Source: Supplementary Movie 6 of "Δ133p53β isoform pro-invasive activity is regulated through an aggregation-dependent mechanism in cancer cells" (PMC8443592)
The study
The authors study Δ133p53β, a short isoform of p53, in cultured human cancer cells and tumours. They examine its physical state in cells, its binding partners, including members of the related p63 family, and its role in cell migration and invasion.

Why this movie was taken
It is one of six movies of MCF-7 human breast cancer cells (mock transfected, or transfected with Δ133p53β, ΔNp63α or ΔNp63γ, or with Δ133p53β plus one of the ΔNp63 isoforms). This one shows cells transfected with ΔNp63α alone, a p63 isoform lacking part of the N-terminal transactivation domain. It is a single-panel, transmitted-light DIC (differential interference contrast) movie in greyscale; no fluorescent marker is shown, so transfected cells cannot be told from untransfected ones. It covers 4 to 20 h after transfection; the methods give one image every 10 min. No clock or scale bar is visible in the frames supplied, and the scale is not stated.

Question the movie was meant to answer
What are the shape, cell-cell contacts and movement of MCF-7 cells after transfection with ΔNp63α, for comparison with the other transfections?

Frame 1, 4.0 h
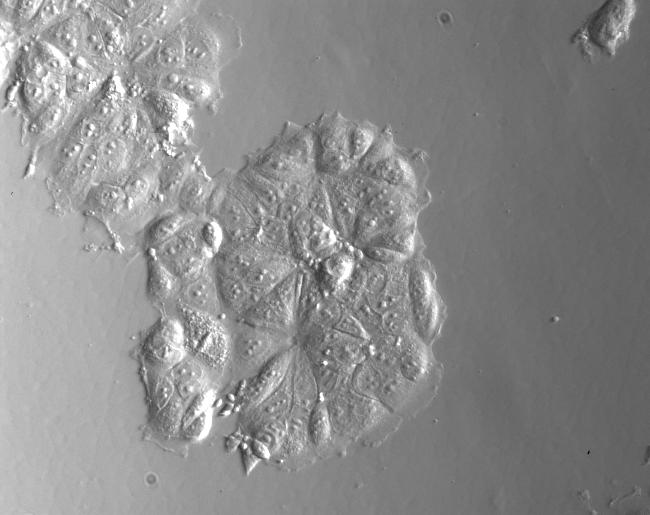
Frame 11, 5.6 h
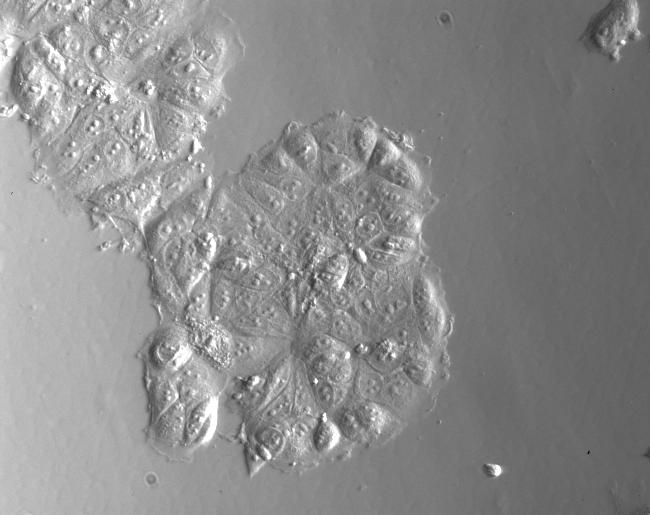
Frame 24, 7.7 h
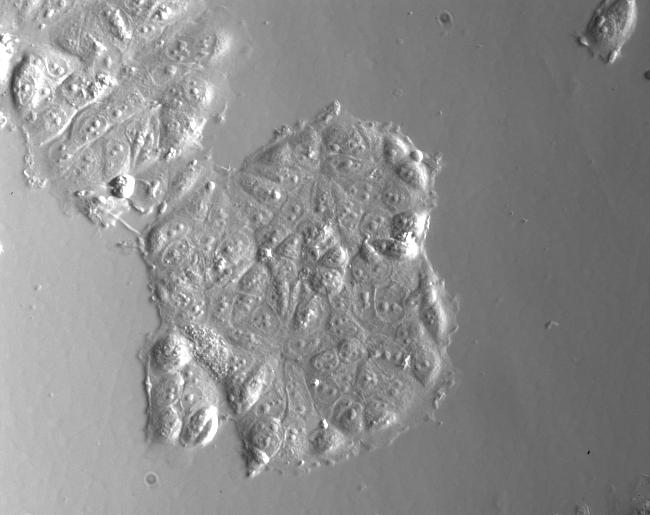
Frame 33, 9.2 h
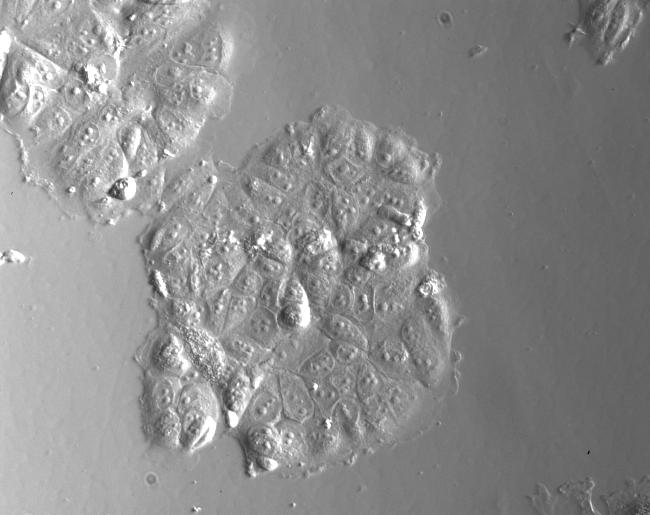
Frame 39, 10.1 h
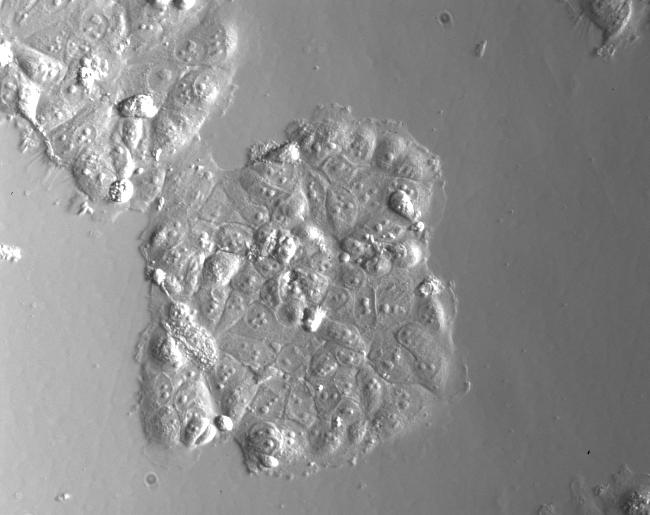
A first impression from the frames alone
A granular mound erupts about where an earlier, bodiless rosette had its focus. Frames: at 4.0-7.1 h wedge cells converge on one point with no raised body on it, and the rosette then loosens. At 13.1-13.2 h a granular mound appears at about the same place, judged against a persistent bright speck and against neighbouring cells. Wedges converge again around it by 14.0-15.3 h. Knowledge: in other epithelia, extrusion can occur preferentially at sites of stress concentration or topological defects. Inference: a multicellular vertex may leave a mechanically weak site that predisposes a cell to later contraction or extrusion. This is one pair of events, matched by eye, and chance is possible.

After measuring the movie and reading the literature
Dying-looking cell appears where a rosette once was
In a sheet of breast cancer cells, one member of an early pinwheel of cells later spread over the pinwheel's centre and then abruptly shrank into a bright granular ball, but this is one event in a sheet where such balls are common, so it does not show that the old pinwheel weakened the spot.

What could not be tested comes first: there is no death, transfection or tension marker, and rosettes could not be scored formally in the sister movies. The central test that was possible, on three foci and 16 large bodies in one movie, did not support the proposed cause.

The sequence itself is real, once. Early wedge-shaped MCF-7 cells meet at one flat point below the middle of the island and loosen over the next hours. At frames 57-58 a cell at nearly the same place collapses into a bright granular ball; local contrast jumps from about 21 to 63. It lies about 15 px from the old focus relative to a bright speck, about 25 px by tissue-flow tracking, both under a cell width.

Followed back by eye, the collapsing cell is a flat cell with two nucleoli, already a rosette member at frame 7, its nucleus about 28 px from the focus. As the rosette dissolves it spreads over the old meeting point, sits there for hours as an ordinary cell, and collapses. The proposed refutation, that it was never beside the vertex, therefore fails. Bleb-like material lies along its border for about four hours beforehand, and an adjacent wedge cell sheds a compact body. The later wedges fit neighbours closing in on a shrinking cell (inference).

The proposed meaning is not supported. Of 575 interior points carried with the tissue, 42% have a large persistent body arise within 25 px; the rosette focus ranks at the 48th percentile and the three foci jointly give p = 0.31. Results on the other side: only 2.1% of points land as close to this particular mound, one of three foci had a large body 3 px away, and a looser detector that counts debris gave p = 0.001. Debris was already near two foci at frame 1; whether that explains the looser result is untested. A modest bias is not excluded.

A match needing no memory of the rosette is the best reading (about 0.7). That the collapse is transfection-linked death is only inferred (about 0.45): bright area rises in this movie and stays flat in one mock field, and some, not all, bodies are green where the construct carries EGFP. No repeat was recognised in five other movies, by eye.

In the passages and Fig. 5 that I read, the paper uses these movies only for EMT-like changes and does not report this event. Linking cell loss to stress or topological defects is established, with many events and at the time of extrusion. What remains new is one lineage.

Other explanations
1. Old vertex predisposes to later collapse (first reader): for, cell identity, the 14-25 px match, 1 of 3 foci with a large body at 3 px, loose-detector p = 0.001; against, large-body p = 0.31, rosette itself at the 48th percentile, junction dissolved about 5-6 h before collapse and nucleus moved about 30 px. About 0.08. 2. Neighbouring death or damage seeds the collapse: an adjacent wedge cell sheds a body at frames 30-40 and bleb-like material lies on the border for about 4 h; untested, n = 1, about 0.15; compatible with the best explanation. 3. The early rosette is itself a scar of an extrusion or mitosis before frame 1, so cell loss makes rosettes rather than the reverse: later wedge convergence around the mound shows this direction, the earlier event is unseen; may coexist. 4. Mitotic rounding: rejected, the body stays bright, granular and compact about 7 h, whereas the mitosis at frames 3-8 resolves into two flat daughters. 5. Debris landing from above: rejected, the resident cell is seen contracting at frames 55-57. About 0.02. 6. Focus, drift or splice artefact: rejected, neighbours and speck are continuous and frame differences show no splice.

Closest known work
Nearest opened: PMC10112887 (passages): modelling of 3D monolayers; extrusions tested against random placement and tied to nematic half-integer defects and fivefold disclinations through stress concentration. Same: links arrangement to cell loss, random-position null. Differs: defects at the time of extrusion, many events; not a rosette dissolved hours earlier. What is left as new is only one lineage: a rosette member collapsing over the old focus hours later, with no demonstrated causal link. Saw et al. 2017 (topological defects govern death and extrusion) is cited in the literature but was not found open and not opened. PMC7810754 (opened for keywords, which reached only the reference list; abstract): neighbours close the site of an apoptotic cell with lamellipodia and actomyosin; like the later wedge convergence. PMC12324399 (abstract only): mitotic rounding produces transient rosettes. PMC11500814 (abstract only): tension model of rosettes; no later cell loss in the abstract. PMC12528690 (abstract only): footprint left where a cell died; reverse order. No paper found in 6 searches reporting delayed collapse at a former rosette.

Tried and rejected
Dust spots as drift reference (camera-fixed, useless). Speck as reference (good, but itself on a moving cell). Optical-flow advection (speck error about 9 px). Automatic body detector: finds the frame-58 mound as a positive control; loose setting (43 onsets) includes debris, strict (16 onsets) still includes the frame 26-40 rounding cell that splits in two, so its 42% base rate is somewhat inflated as a rate of collapse. The three foci were picked by eye in frame 1. Formal rosette scoring in sister movies was not feasible: mock has convergence foci filled with debris, and no focus-to-body sequence was recognised there by eye.

